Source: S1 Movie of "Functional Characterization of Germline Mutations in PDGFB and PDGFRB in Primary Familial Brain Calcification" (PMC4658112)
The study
The authors put gene variants found in patients with familial brain calcification into cultured cells and test what they do to PDGF-B or its receptor PDGF-Rβ. They also study mice with altered Pdgfb or Pdgfrb.

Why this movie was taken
It is part of the scratch wound assay. Porcine aortic endothelial (PAE) cells, which have no PDGF receptors of their own, stably express human PDGFRB. After a title card, two panels are labelled: left, wild-type PDGFRB; right, L658P, a missense change in the kinase domain. Confluent layers were serum-starved, scratched (about 730 µm wide) and imaged in an IncuCyte Zoom; greyscale images, no fluorescent marker. The assay used 40 ng/ml PDGF-BB or vehicle; the caption does not say which is shown, but PDGF-BB is likely. The caption gives one image per hour for 13 h (the methods say every 2 h). A day and hour clock is printed in each panel; no scale bar is visible in the frames seen.

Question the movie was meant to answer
How do cells carrying each receptor behave at the scratch over time, and do the two panels differ?

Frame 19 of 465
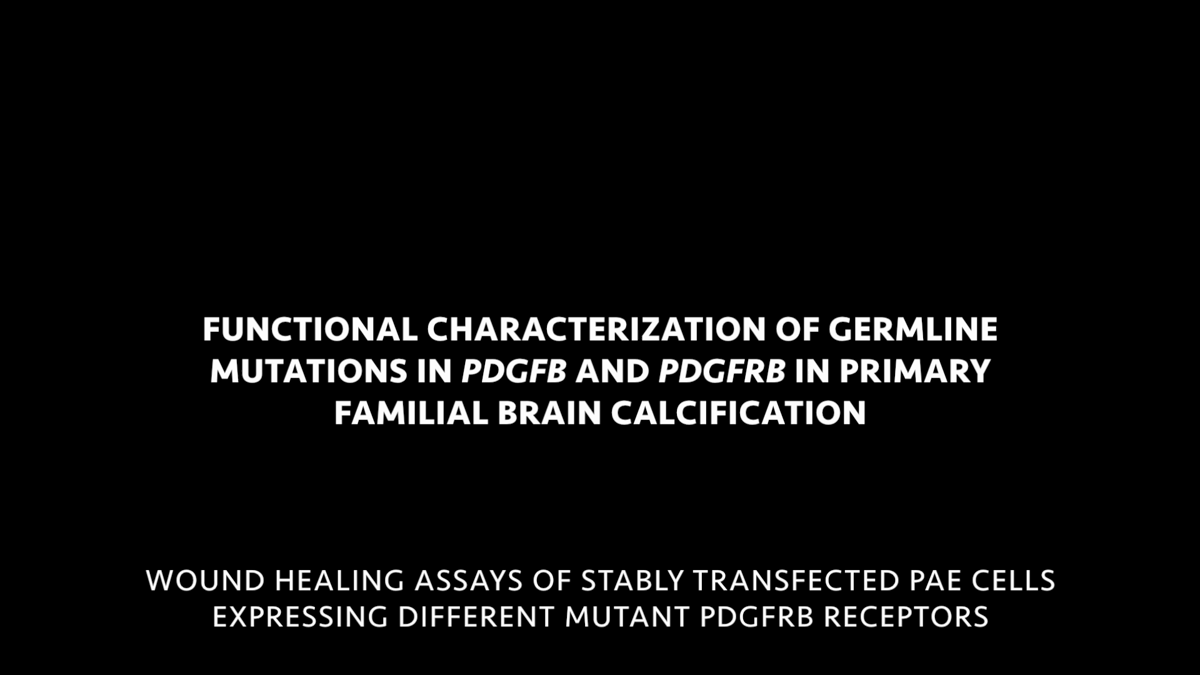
The system is a sheet of porcine aortic endothelial cells that lack PDGF receptors of their own, so any PDGF response must come from the human PDGFRB stably put into them. From other work, PDGF-BB is a dimer that pulls two PDGF-Rβ molecules together. Their kinase domains then phosphorylate each other's tyrosines, and docked proteins such as PI3K, PLCγ and Src drive actin remodelling, lamellipodia and directed migration. In the brain, endothelial PDGF-B signals this way to pericytes, and loss of that signal is linked to familial calcification.

The scratch removes a strip of the confluent layer, giving edge cells free space to enter. Serum starvation lowers other growth-factor input, so the receptor's contribution should stand out. L658P puts a proline in the kinase domain; in other cell lines this receptor had no kinase activity and failed to activate Akt, PLCγ or STAT3 after PDGF (PMC4288366). If the same holds here, and if PDGF-BB was added, wild-type cells should enter the gap faster than mutant cells. Endothelial cells also migrate somewhat without PDGF, so slow mutant closure would not mean no movement.

No cells are visible yet: this frame is a title card naming the wound healing assay in PAE cells expressing mutant PDGFRB receptors, so the state of either layer cannot be judged.

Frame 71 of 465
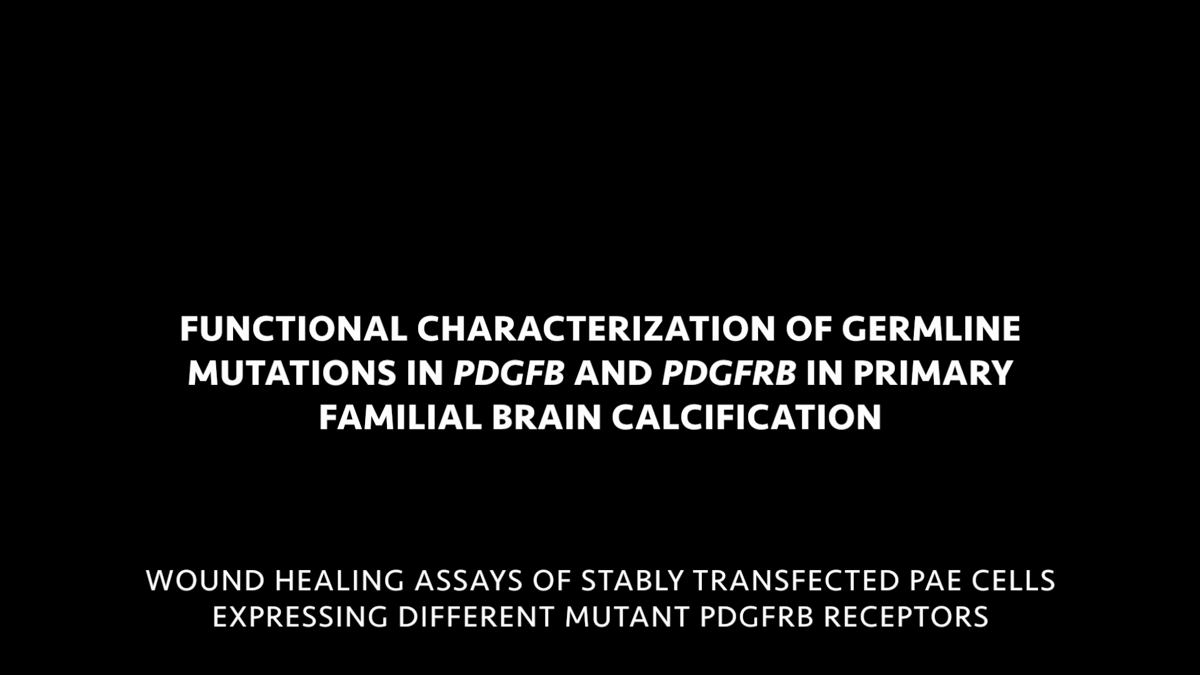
The endothelial layers are still not on screen: the title card persists through this interval, so no wound time has been shown and nothing can be said yet about how wild-type or L658P cells behave.

When the cells appear, the first image will matter as a baseline. Both layers should be equally confluent with scratches of similar width, because a sparser layer or narrower wound would change closure without any difference in receptor signalling. The informative sign will then be how edge cells respond: PDGF-Rβ signalling would probably show as broad protrusions and sustained advance into the gap, whereas a receptor with a failing kinase should leave only the cells' basal migration. Closure could also include some cell division, although over about 13 h in serum-starved cells migration should probably dominate.

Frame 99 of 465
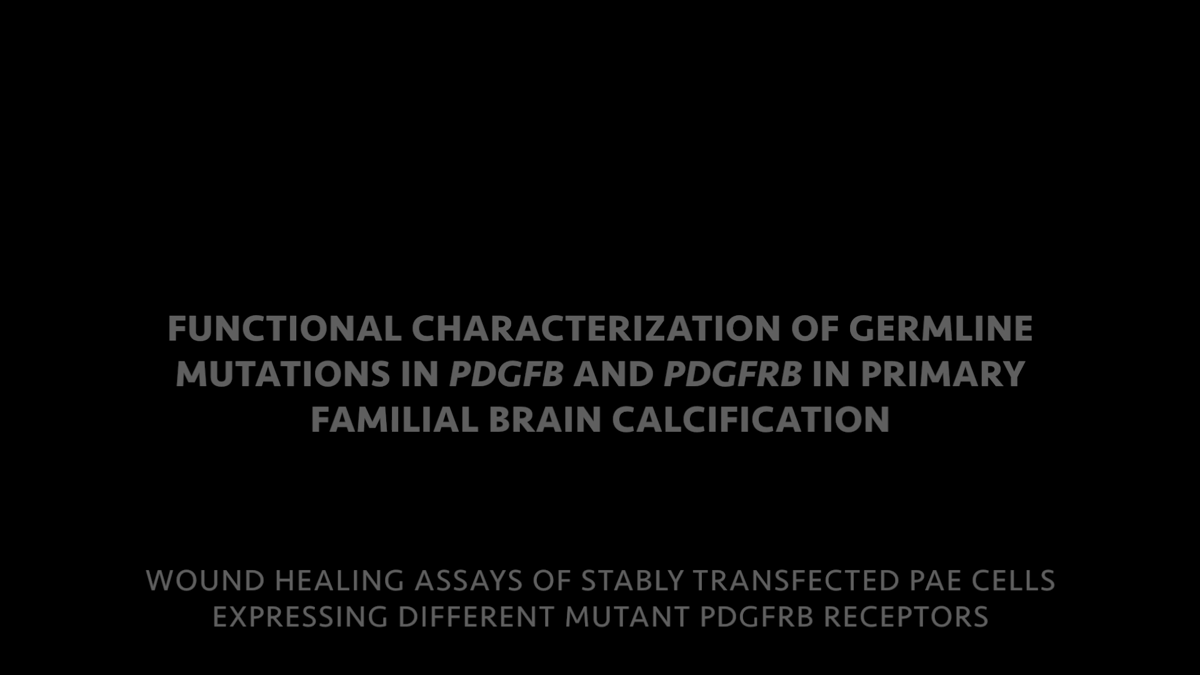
Neither endothelial layer has appeared yet: the title card is only fading out, so no wound time has passed on screen and the fading says nothing about the cells. The expectations for wild-type and L658P cells remain untested.

One point will matter when reading the panels. The two layers are separate stable transfectants, so they may differ in how much receptor reaches the cell surface as well as in kinase activity. A misfolded kinase domain can, in some other receptor tyrosine kinases, hold the protein back inside the cell or speed its degradation. That is not what was found for L658P elsewhere: in stably transfected HT-1080 cells it was made at about the wild-type level, by blot and by surface staining, but was not phosphorylated after PDGF (PMC4288366). Slower closure by L658P cells would therefore most simply reflect lost catalysis, though receptor level in these PAE lines, or ordinary differences between lines, could still contribute. Unlabelled images of migration cannot separate these; that would take blots of receptor level and tyrosine phosphorylation.

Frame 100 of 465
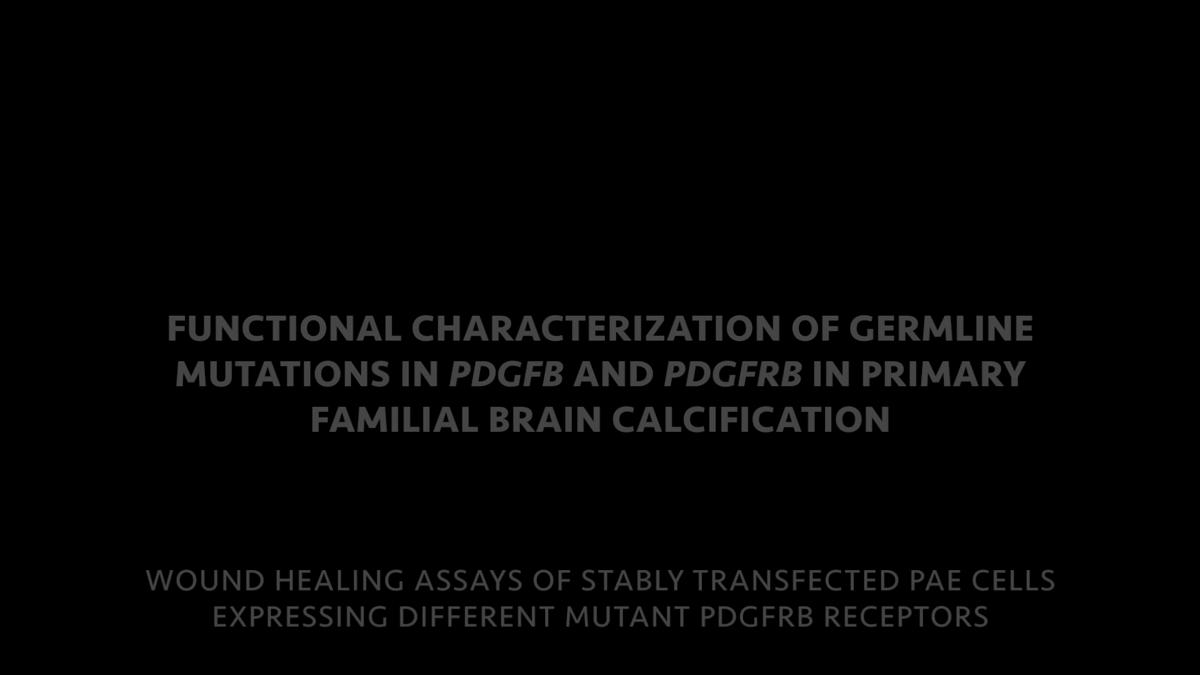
The wild-type and L658P endothelial layers are still out of view: only the title card goes on fading, one frame further than before, so this interval adds no wound time and no evidence about migration or receptor signalling. The expectations set out earlier stand untested.

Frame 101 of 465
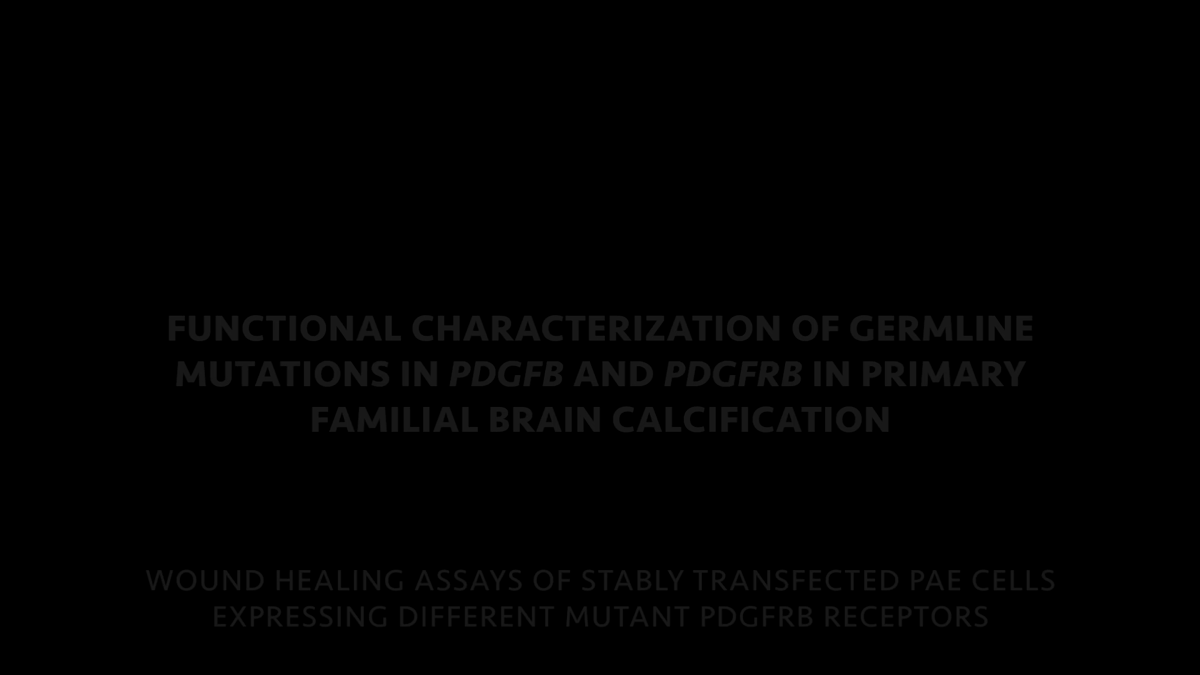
The endothelial layers have still not come into view: the title card is almost gone, and neither the wild-type nor the L658P cells, nor a clock, is visible. No wound time has passed on screen, so this interval neither supports nor weakens the expectation that the kinase-domain change slows entry into the scratch. The baseline comparison of confluence and wound width has to wait for the first cell images.

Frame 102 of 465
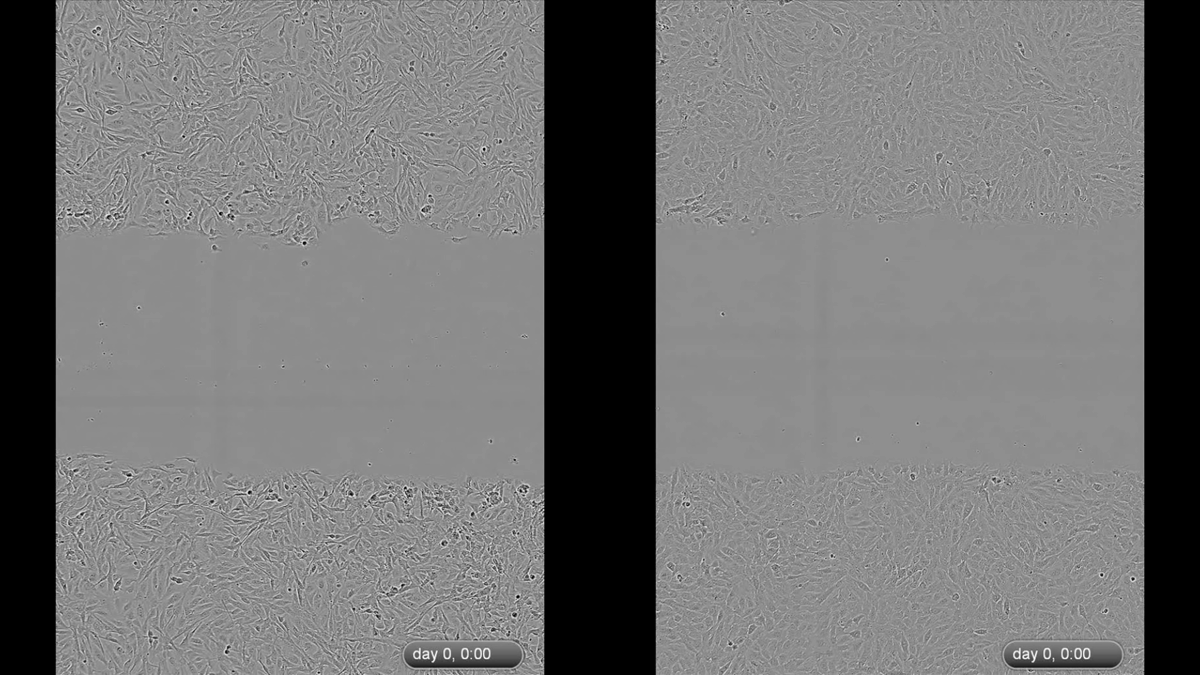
Both endothelial layers are at their starting state, with the clock at 0:00: the scratch has just freed the edge cells from neighbours on one side, and neither edge has yet advanced. The wild-type and L658P gaps are cell-free apart from a few loose bodies and are about equally wide, so the baseline for comparing closure is reasonably fair.

The layers are not identical, though. Wild-type cells look more spindle-shaped and less tightly packed, with clusters of rounded, probably damaged or detaching cells along the cut. L658P cells form a flatter, more continuous sheet with tighter contacts. Ongoing signalling from the wild-type receptor could loosen contacts and elongate cells, but clonal differences, density or focus could also explain this, since the wild-type image has stronger contrast. A tighter sheet might itself slow edge cells, so later differences in closure need not come from kinase activity alone.

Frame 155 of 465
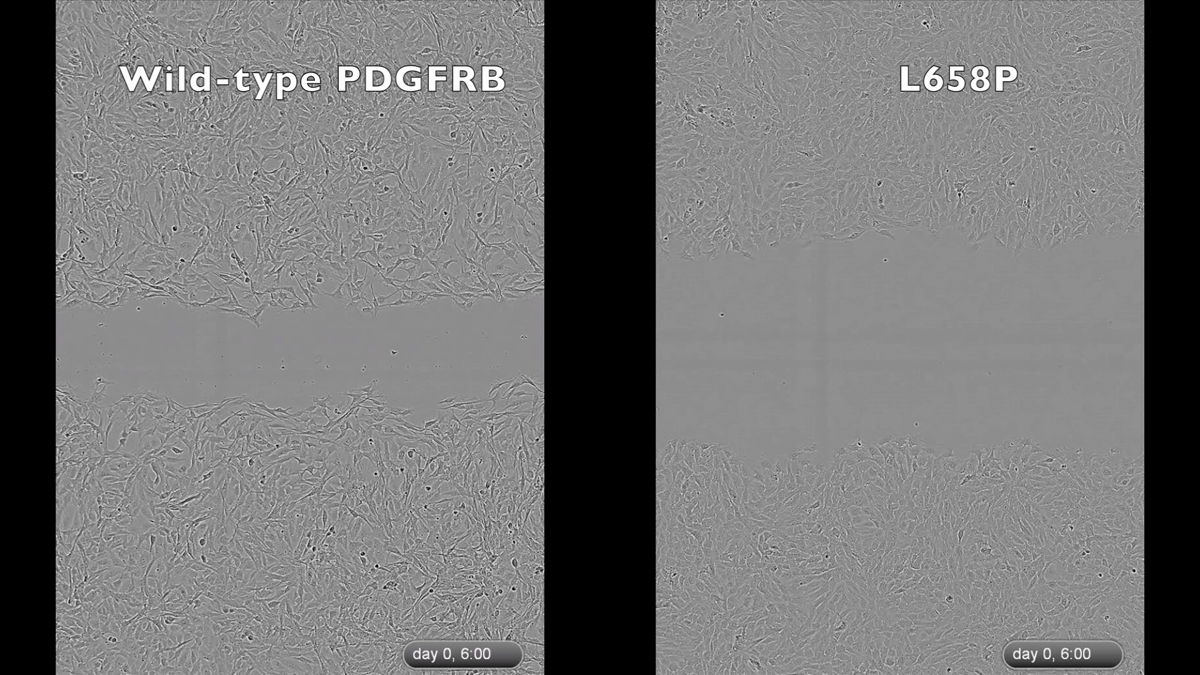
The wild-type PDGFRB cells are closing the wound several times faster than the L658P cells. By 6 h, both wild-type edges have advanced steadily, leaving somewhat over a third of the original gap, whereas the L658P gap has narrowed by only about 15%. Calibrated roughly from the 730 µm scratch, each wild-type edge moves some 35 µm per hour and each L658P edge about 10.

That speed points to migration rather than division. Wild-type cells follow the front as a loosening sheet, with cell-free spaces opening between spindle-shaped cells behind it; many leading cells lie along the edge. The clusters of rounded cells at the cut have largely dispersed, so wound damage did not hold this layer back.

If PDGF-BB is present, wild-type receptor is probably driving actin protrusion and turnover of adhesions through PI3K and Src. L658P cells stay closely packed and creep forward, consistent with basal, receptor-independent migration. Without a vehicle control, the lines' initial difference in packing could still contribute.

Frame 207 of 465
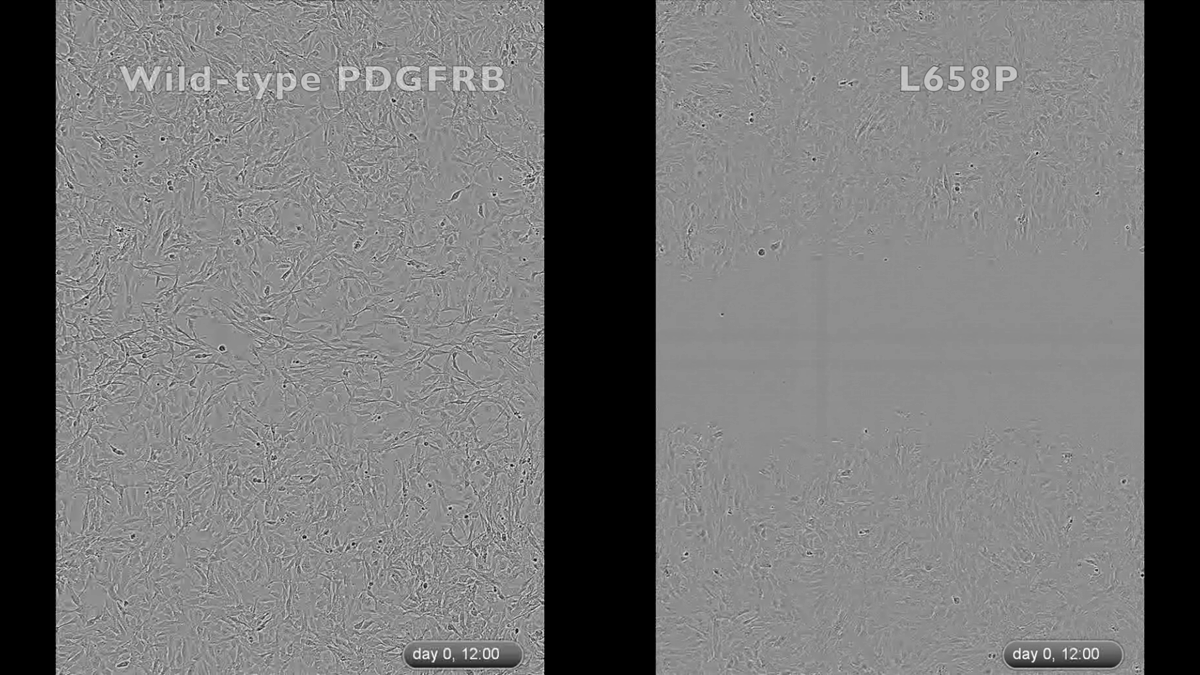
The wild-type PDGFRB layer has closed its wound: about a sixth of the gap was still open at 8 h, the two fronts had met along most of their length by 10 h (no 9 h image is shown), and by 12 h only small cell-free pockets remain. The edges kept roughly their earlier speed (about 35 µm per hour each) until they were close to meeting, so the drive to migrate was sustained. The cells bridging the old gap are spindle-shaped, and many lie along the line of meeting instead of across it. Leading cells already lay this way at 6 h, before any contact, so the seam probably inherits the orientation of the two fronts; meeting the other side need not have turned them. The healed layer stays loose, as expected if spreading and movement of existing cells, more than division, filled the space.

L658P cells still leave about three quarters of their gap open, and their edges have slowed to roughly 5 µm per hour, about half their average over the first 6 h. The edge has become uneven, and cells behind it increasingly point toward the gap, the reverse of the wild-type pattern, so these cells sense the free space but gain little ground. Falling contrast in this panel may hide some thin cells and exaggerate the slowing. Early movement that fades argues against a merely delayed start. It fits basal motility with little receptor input, although ligand addition and receptor level remain unknown here.

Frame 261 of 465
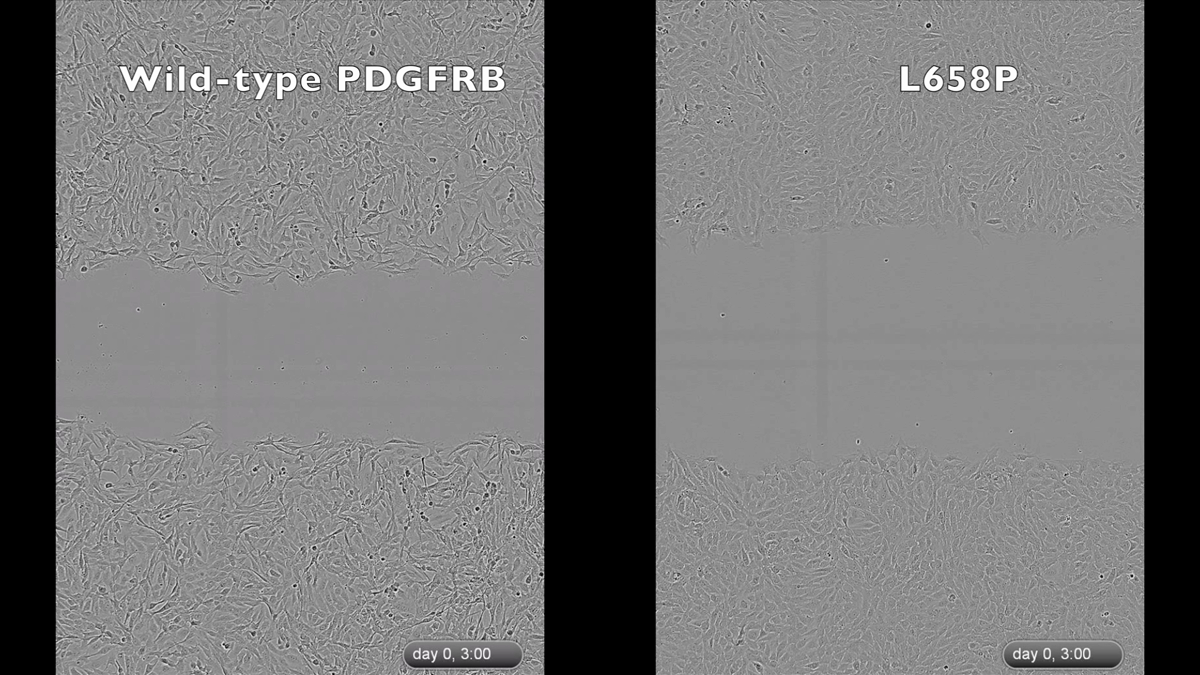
The wild-type PDGFRB cells start invading almost at once. The movie has restarted from 0:00, replaying the same wounds more slowly, so the reopened gaps are neither a retraction nor an independent repeat. The slower replay makes the early phase easier to follow: both wild-type edges have moved slightly by 1 h, and by 3 h about a third of the gap is filled, roughly 40 µm per hour per edge.

With so little delay, the cells probably use signalling and actin machinery already in place more than newly made proteins, and division could hardly contribute this much. The rounded clusters along the cut thin out by 3 h, while spindle-shaped cells already lie along the front, which suggests that some rounded cells respread, though others may detach.

L658P cells also set off at once but have closed only about 10%, staying packed behind short protrusions. Their edges move at about 13 µm per hour here, faster than they did later, so the wound itself seems to trigger a modest advance that these cells do not sustain. The lines therefore differ in speed from the first hours, before crowding or depleted ligand would be likely causes, but reduced kinase activity, receptor level and cell-line differences remain possible.

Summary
PAE endothelial cells at a scratch gain free space on one side and crawl into it. From other work, PDGF-BB-bound PDGF-Rβ dimers activate PI3K and Src, driving protrusion and adhesion turnover; these cells have only the introduced human receptor.

At 0:00 the two gaps were similarly wide, but wild-type cells were looser and more spindle-shaped than the tightly packed L658P cells. Wild-type edges moved within the first hour and filled about a third of the gap by 3 h and nearly two thirds by 6 h, at a sustained 35–40 µm per hour per edge. The fronts met along most of their length between 8 and 10 h, leaving small pockets at 12 h. L658P edges also set off at once, at about 13 µm per hour, but slowed to roughly 5 µm per hour after 6 h, with about three quarters of the gap still open at 12 h. The speed and spreading favour migration over division. The second showing is a slower replay, so each line is represented by one wound.

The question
Wild-type PDGFRB cells invade the scratch early and nearly close it, whereas L658P cells advance slowly and lose speed. The movie clearly shows this difference: frame 102 gives the baseline (0:00), frame 261 the early divergence (3 h, replay), frame 155 the 6 h state and frame 207 the outcome at 12 h.

It answers only partly why they differ. In other cell lines L658P is made at about the wild-type level but has no kinase activity (PMC4288366), and the result fits that if PDGF-BB was present. Still, the ligand condition is not stated, no vehicle or receptor-free panel is shown, and the lines already differed at 0:00. Kinase activity, receptor level and clonal differences cannot be separated by this movie alone.

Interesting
1. Wild-type cells are looser and more elongated at 0:00. Receptor activity before wounding might weaken cell–cell contacts; clonal origin, density or focus could also explain it. The difference is fairly clear, its cause uncertain. Test: stain VE-cadherin in several matched clones, with and without a PDGFR kinase inhibitor.

2. Many leading wild-type cells lie along the wound edge from 3 h, well before the fronts meet, yet the front advances quickly; cells behind the L658P edge instead come to point toward the gap while barely advancing. Wild-type cells might protrude from their long sides, or repeatedly turn and change places. The alignment is clear in wild type and moderate in L658P; the mechanism is a guess. Test: track sparsely labelled nuclei and F-actin every few minutes.

3. L658P cells advance at first and then slow, while wild-type cells keep their speed. The wound may trigger a short receptor-independent response that needs receptor signalling to be sustained; residual signalling is less likely given the kinase-dead receptor in other cells. The early movement is clear, the slowing less so because contrast falls late in that panel. Test: compare receptor-free PAE cells, L658P cells with vehicle, PDGF-BB or kinase inhibitor, and a kinase-dead receptor, while measuring surface receptor and its phosphorylation, and blocking division.

